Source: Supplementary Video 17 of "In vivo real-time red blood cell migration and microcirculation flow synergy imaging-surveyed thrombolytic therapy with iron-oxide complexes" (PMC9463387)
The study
The authors induce a thrombus in a leg vessel of anaesthetised ICR mice with ferric chloride-soaked filter paper, then image blood flow by capillary microscopy (CM) and laser speckle imaging, without treatment or after tail-vein injection of urokinase or IPN@UK (iron-oxide nanoparticles coated with urokinase, a clot-dissolving drug).

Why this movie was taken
It belongs to the IPN@UK time series (after epidermis removal, then 10 min, 1, 2, 6 and 12 h after injection); this is 6 h. Single greyscale CM view, label-free: 420 nm LED light and crossed polarizers, contrast from absorption by red blood cells, which appear dark. Camera 60 Hz, total magnification 11; playback rate not stated. No clock, label or scale bar is visible in the frames supplied.

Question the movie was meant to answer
What is the state of red blood cell movement and blood flow in the imaged vessels at this time after injection?

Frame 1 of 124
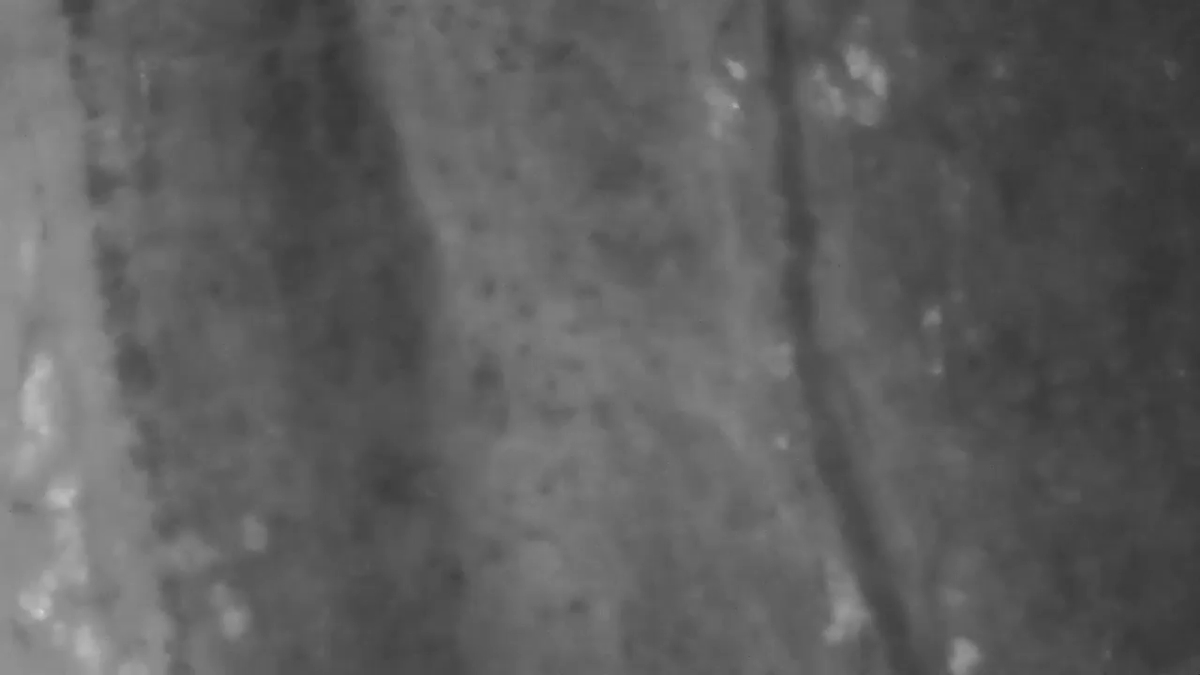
The system is the microcirculation of a living mouse leg, where vessels carry red blood cells through the tissue. Haemoglobin absorbs 420 nm light strongly, so vessels darken according to how many red cells lie in the light path, while plasma, vessel wall and fibrin are nearly invisible. In other work, ferric chloride strips the vessel lining and exposes the wall beneath to platelets and clotting factors, so that a clot forms and can stop flow [PMC4116643]. Urokinase converts plasminogen to plasmin, which cuts fibrin; here it rides on iron-oxide particles, nominally injected 6 h earlier. That time is insecure, because most of this footage is also published as the 2 h recording. The movie asks whether red cells are moving again.

At this moment a narrow vessel holds an unbroken column of red cells along its visible length, with no gap to suggest a blockage. The broad band beside it is probably a larger vessel. It is unevenly filled: red cells seem densest along the side facing the narrow vessel and sparser across the rest, where the shading is patchy. That could reflect partial refilling, separate streams, residual clot or simply overlying tissue. Small dark clumps line the band's far edge, perhaps red cells in a fine vessel or stuck at the wall. A filled vessel can still be stagnant, so one frame cannot establish flow.

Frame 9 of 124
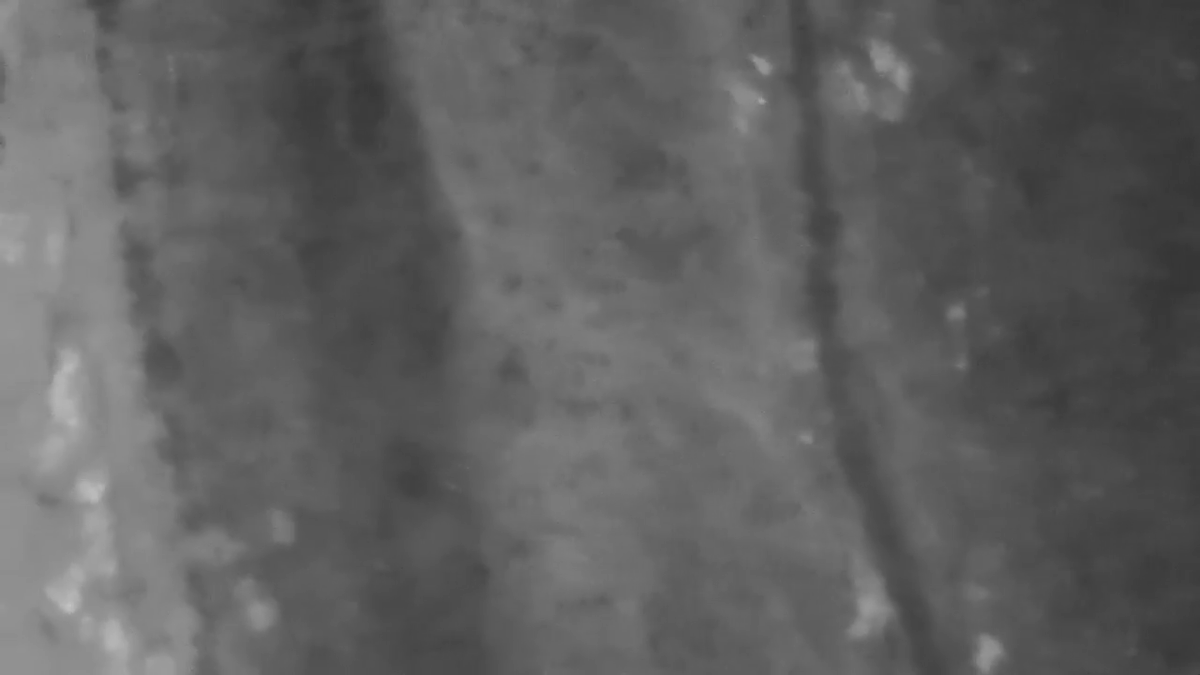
The vascular bed shifts sideways as one piece late in this interval, after staying nearly still at first; about half of the shift falls between frames 8 and 9. Both vessels and the tissue between them move together with little change in spacing. A breath, a muscle twitch or repositioning of the microscope could each carry the view like this, and none of them says anything about blood flow.

Relative to their vessels, the red cells show no clear displacement over so short a span. The clumps along the far edge of the broad band keep their order and spacing, which favours cells held in place, or fixed tissue structures, over freely passing cells. The denser side of the band and its patchy filling also persist, so the uneven distribution is stable for now; residual clot, steady separate streams and overlying tissue all remain possible.

The narrow vessel stays continuously filled, with no visible plasma gap or cell cluster travelling along it. A densely packed, flowing column could look just as uniform, so this does not establish stasis.

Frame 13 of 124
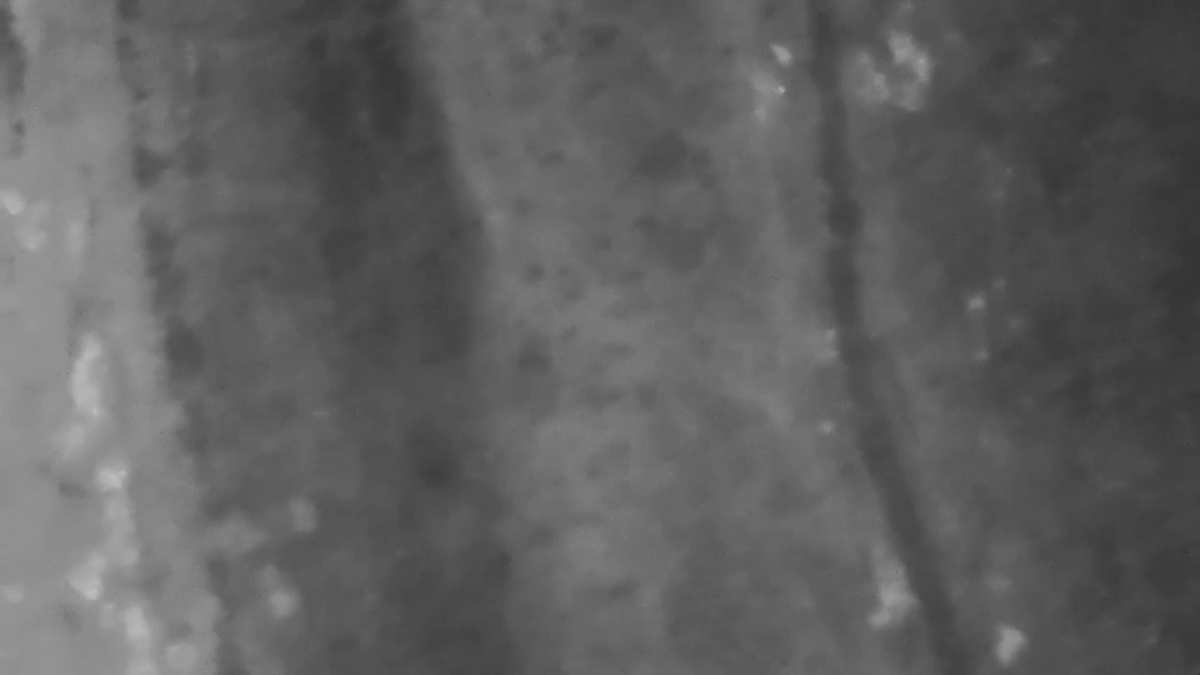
The vascular bed is displaced as a unit again: it barely moves over the first half of the interval, then shifts quickly sideways and partly along the vessels. Both vessels and the specks between them travel together, so either a breath or twitch moves the leg, or the microscope moves over it. The movie cannot separate these, and without a reliable time base the pause between the two bouts cannot be matched to breathing rate.

Once that motion is discounted, the clumps along the broad vessel's far edge still keep their places through a second jolt, strengthening the view that they are held cells or fixed structures. Mottling on the vessel's dense side changes faintly, with no pattern that can be followed downstream over these few frames; it could be moving red cells, or blur as the view shifts. The narrow vessel keeps its calibre and unbroken red-cell column, so flow remains undetermined in both.

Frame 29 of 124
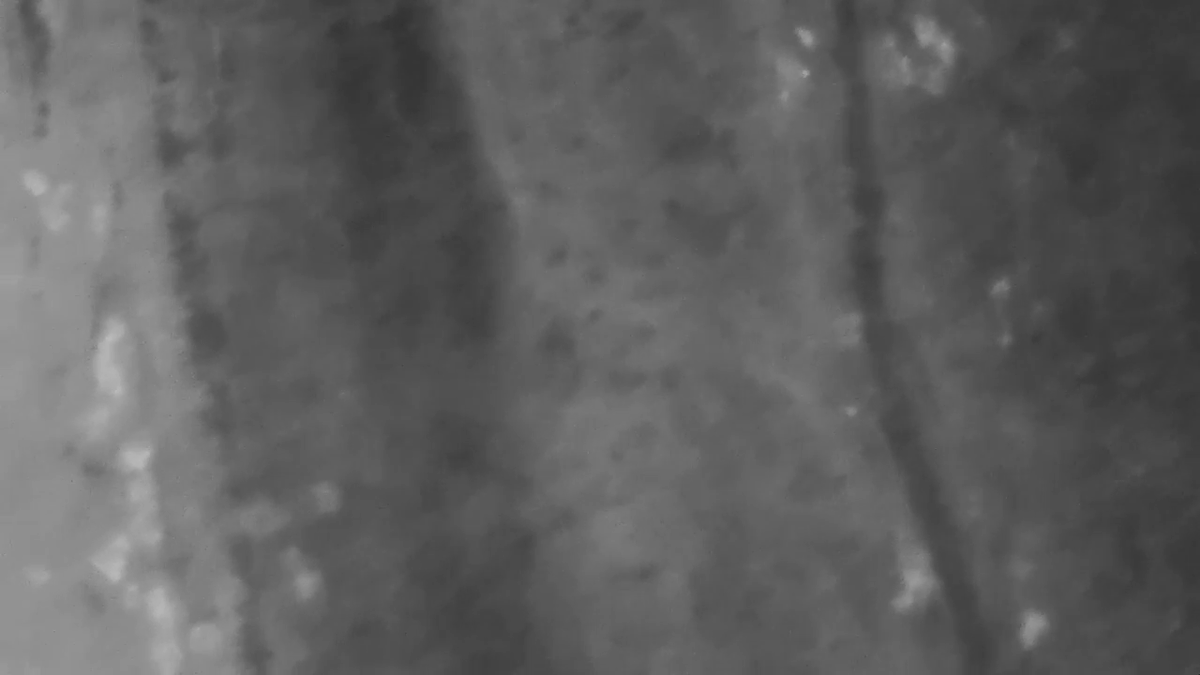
Blood is probably moving along the dense side of the broad vessel. Once the view steadies after frame 14, faint darker packets slip past the fixed wall along this side, all in one direction, away from the level of the narrow vessel's bend and into the darkest stretch. They advance roughly a fifth of the narrow vessel's width per frame. The tissue between the vessels shows no such packets, so these are best read as red-cell-rich portions of a flowing stream, although they are barely darker than their surroundings.

The vascular bed itself finishes its last jolt by frame 14, eases back slightly, holds nearly still and starts to shift again around frame 25, moving most just before frame 29. This carries all structures together, through movement of the leg or the microscope, and blurs the fine mottling at the end.

The narrow vessel shows no comparable movement. Its slightly darker, wider stretch keeps its place along the wall, so it is probably local geometry or held cells, and a dense, uniform stream there could still go unseen. The rest of the broad vessel keeps its patchy filling.

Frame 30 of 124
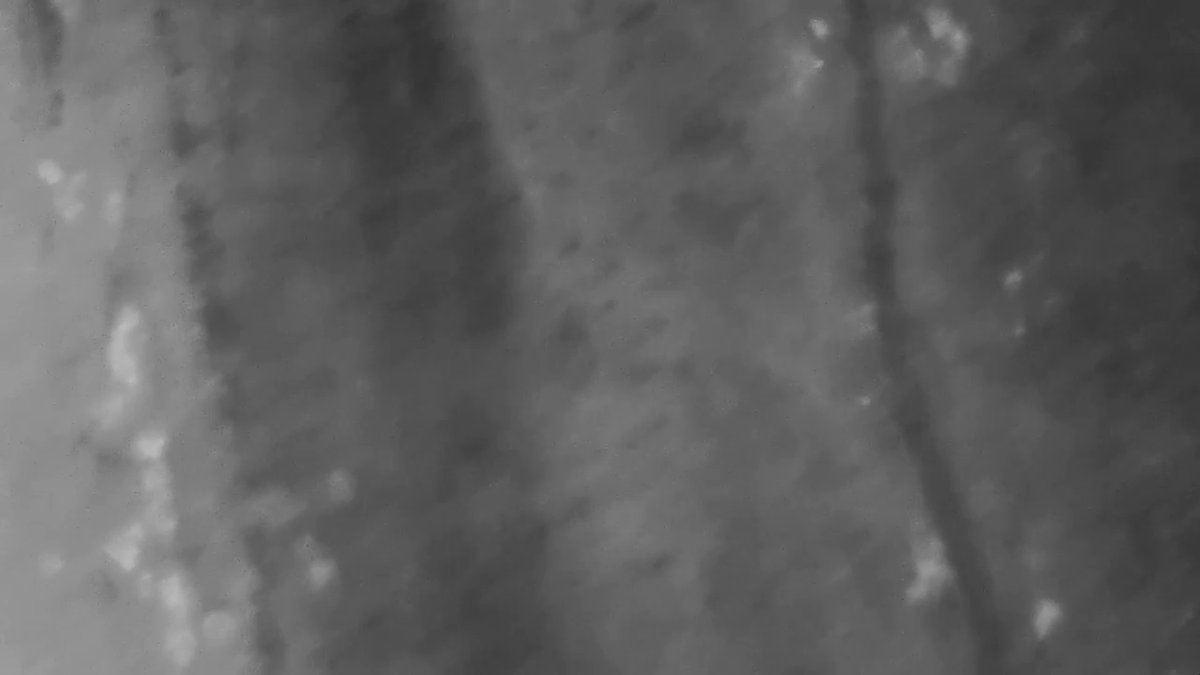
The vascular bed is still in the jolt that began around frame 25: within a single frame it slides further sideways and about half as far along the vessels. The narrow vessel, both edges of the broad vessel and the specks between them all move by nearly the same amount, so the tissue is carried almost rigidly, by the leg or by the microscope, with no visible change in vessel calibre.

The fine mottling is now drawn into short oblique streaks. These could be mistaken for streaming red cells, but they follow the direction of the tissue shift, cut across the vessels' long axes and also appear in the tissue between vessels, so they are best explained by motion blur. The slow packets on the broad vessel's dense side cannot be followed through it.

The clumps at the broad vessel's far edge move with the wall, and the narrow vessel's red-cell column stays unbroken. This frame therefore adds nothing about flow in either vessel.

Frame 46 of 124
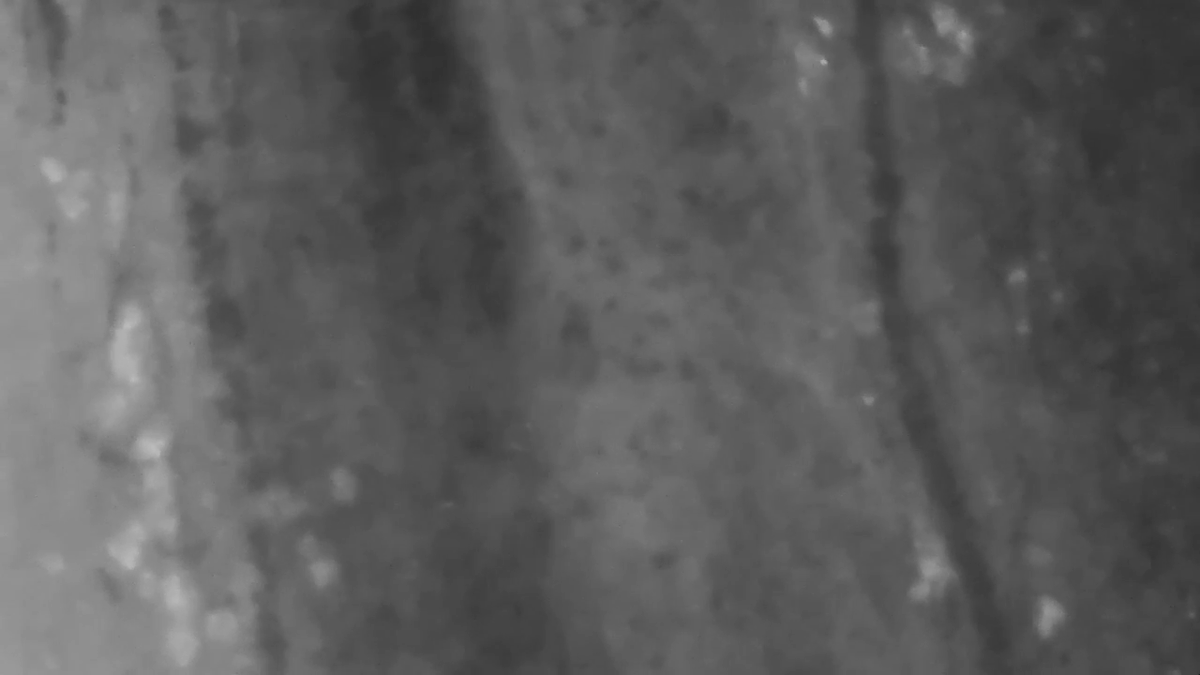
The vascular bed overshoots, springs back and then steadies. The jolt peaks about frame 31, rebounds by roughly half the narrow vessel's width by frame 34, and dies away in small swings by about frame 42, close to its frame 30 position. That rebound fits an elastic push on the leg, such as a twitch or breath, but a bumped microscope would rebound too.

As the motion stops, the oblique streaks shrink back into compact specks, including those between the vessels, confirming that they were blur and not streaming red cells. The specks then keep their places, so they are probably fixed structures or red cells held in tiny vessels.

The clumps along the broad vessel's far edge also stay put. Its dense side again shows darker strands running lengthwise; their reappearance reflects lost blur, not refilling. In the last few frames a faint darker packet begins to advance there, in the same direction as the packets seen before the jolt. The narrow vessel keeps its calibre and unbroken red-cell column, with no cluster or plasma gap that can be followed along it.

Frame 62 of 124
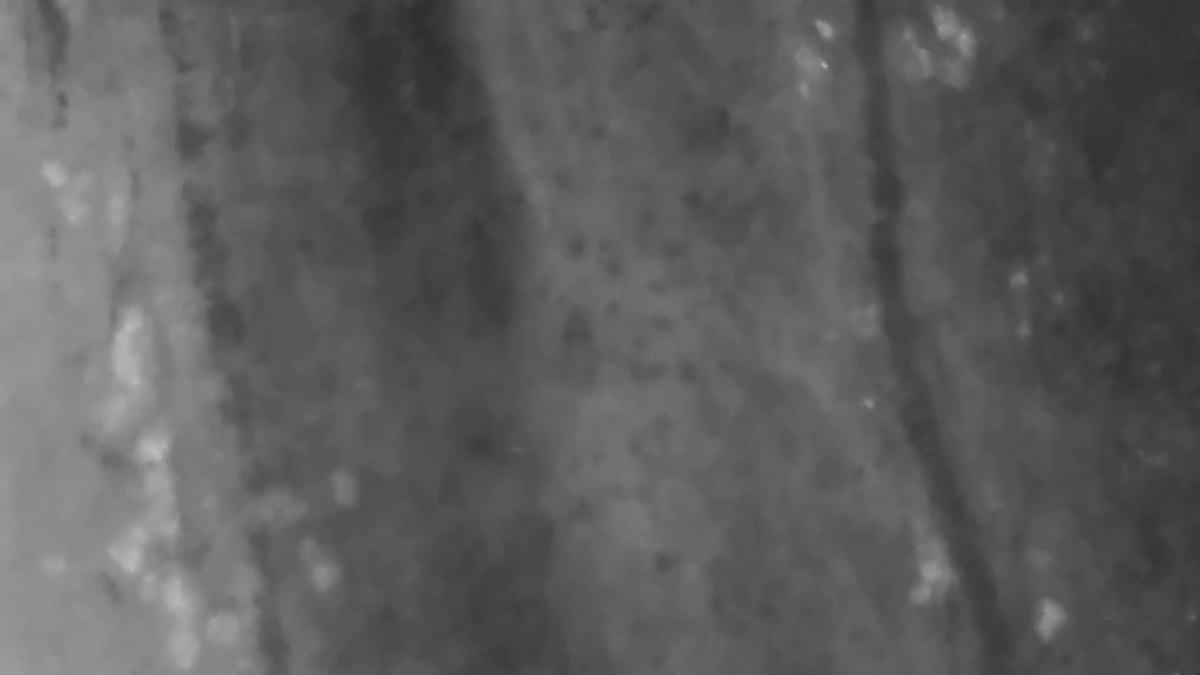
Blood moves along the dense side of the broad vessel, and this steady stretch shows it best so far. A faint darker packet advances along the darkest stretch of that side through frames 46 to 62, while the wall and the specks outside the vessel stay put. It covers about two and a half widths of the narrow vessel, at roughly a sixth of a width per frame, in the direction seen before the last jolt. It is most likely a red-cell-rich portion of the stream; steady one-way travel argues against noise or tissue wobble, which swings back and forth. The packet is only slightly darker than its surroundings, so its pace is a rough guide to cell speed.

The vascular bed only wobbles here, by about a quarter of the narrow vessel's width. The clumps along the broad vessel's far edge keep their places, so they are fixed structures or held red cells. The paler part of the vessel shows no comparable movement, so it may be slower, clotted, cell-poor or hidden by tissue.

The narrow vessel keeps its calibre, and its wider, darker stretch stays in place. Flow there is still unresolved.

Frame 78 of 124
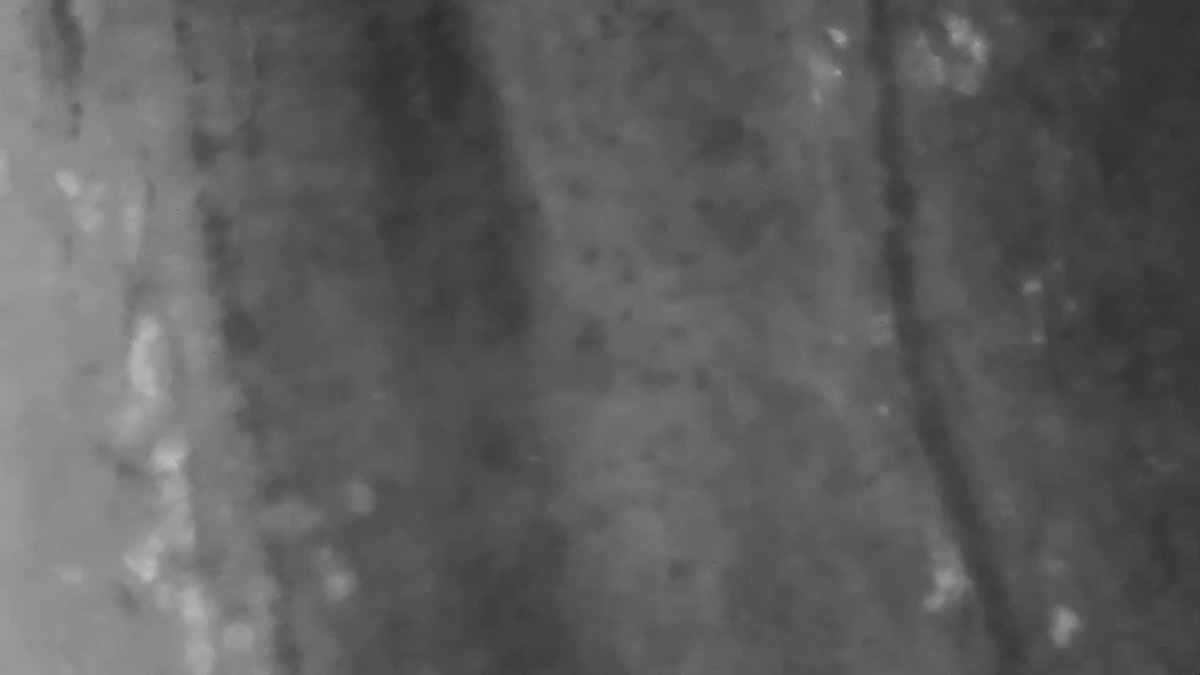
The stream on the broad vessel's dense side probably continues. Between about frames 65 and 76, another faint darker packet slips along the same side in the same direction, again while the wall and outside specks stay nearly fixed. It moves somewhat faster than the last one at first, by up to about a third of the narrow vessel's width per frame. Repeated packets travelling one way are better explained by uneven red-cell density in flowing blood than by shifting focus.

The quiet stretch then ends with a new jolt: the vascular bed wobbles until about frame 75, then shifts quickly sideways to frame 78. Movement of the leg and of the microscope both remain possible, since the whole field travels together.

Both vessels, the specks between them and the clumps along the broad vessel's far edge ride together, with no visible change in calibre. Those clumps have held their order through another displacement, so they are probably fixed structures or red cells held at the wall. No red-cell cluster or plasma gap advances through the narrow vessel, and neither clot breakdown nor refilling is visible.

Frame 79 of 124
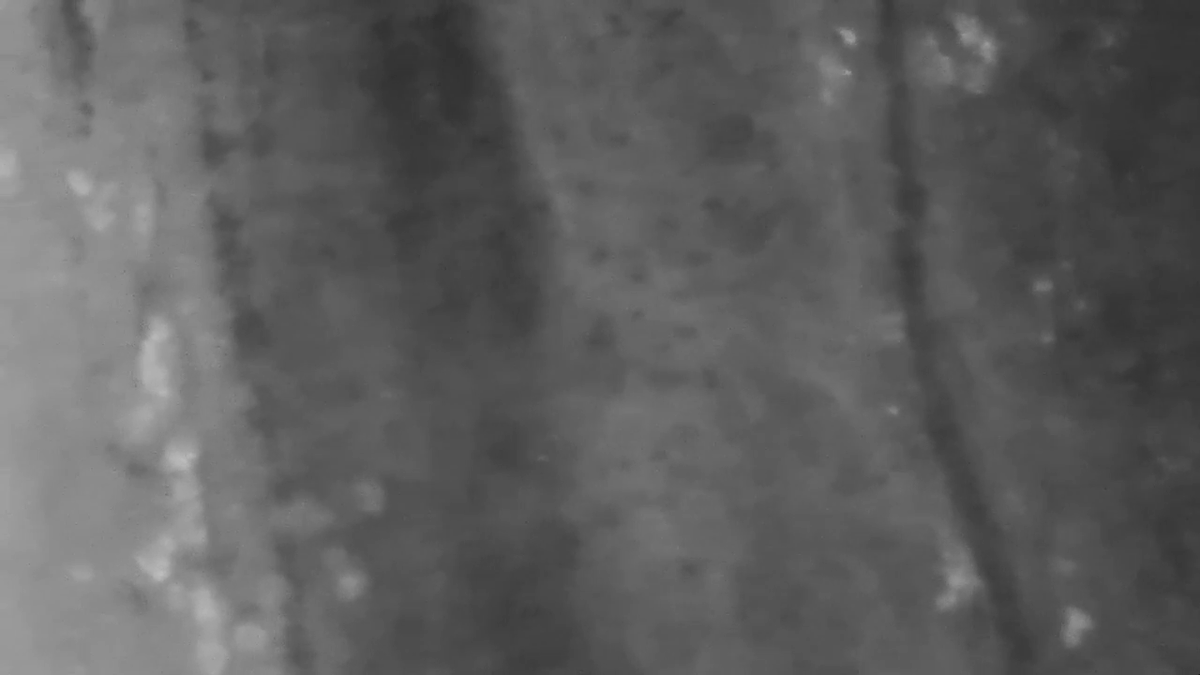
The vascular bed is still in the jolt that began around frame 75, and within this single frame it slides further, almost purely sideways. The narrow vessel, both edges of the broad vessel, the specks between them and the clumps along its far edge all move by nearly the same amount. The tissue is therefore carried almost rigidly, by movement of the leg or of the microscope, with no visible stretching or change in vessel calibre.

This movement runs across the vessels, so it cannot be mistaken for red cells advancing along them. Once it is discounted, the clumps keep their order and spacing, the broad vessel's denser side keeps its outline, and the narrow vessel's red-cell column stays unbroken. One frame during a jolt is too short and too blurred to follow the slow packets on the broad vessel's dense side, so it neither supports nor weakens the flow inferred there.

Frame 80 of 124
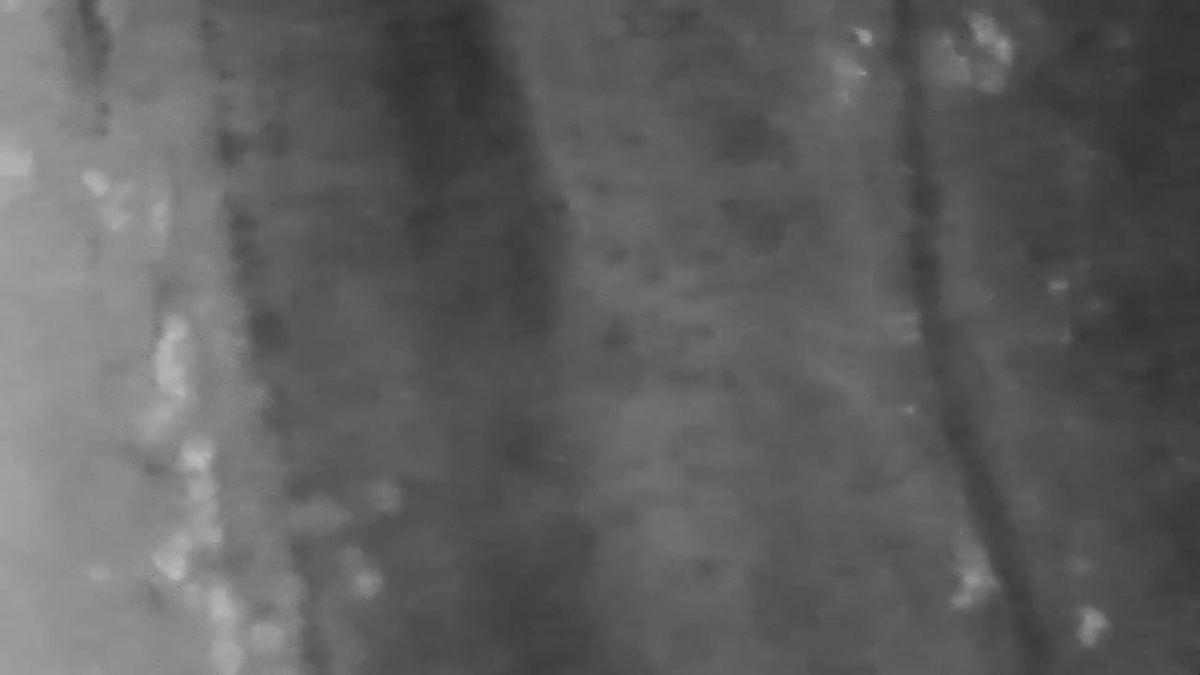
The vascular bed is still sliding in the same jolt and makes its largest single-frame step so far, sideways with almost no movement along the vessels. The narrow vessel, the broad vessel's two edges and the clumps along its far edge all travel by nearly the same amount, so neither vessel visibly stretches, narrows or widens. The push is still one-way, with no recoil yet; a twitch, a breath or a shift of the microscope would all look like this.

The specks between the vessels look slightly smeared across the vessels, in line with the tissue movement, so this is blur and not red-cell flow. The broad vessel's denser side and the narrow vessel's unbroken red-cell column ride along unchanged. The frame therefore shows no new sign of clot breakdown or refilling, and the blur hides any packet moving along the broad vessel.

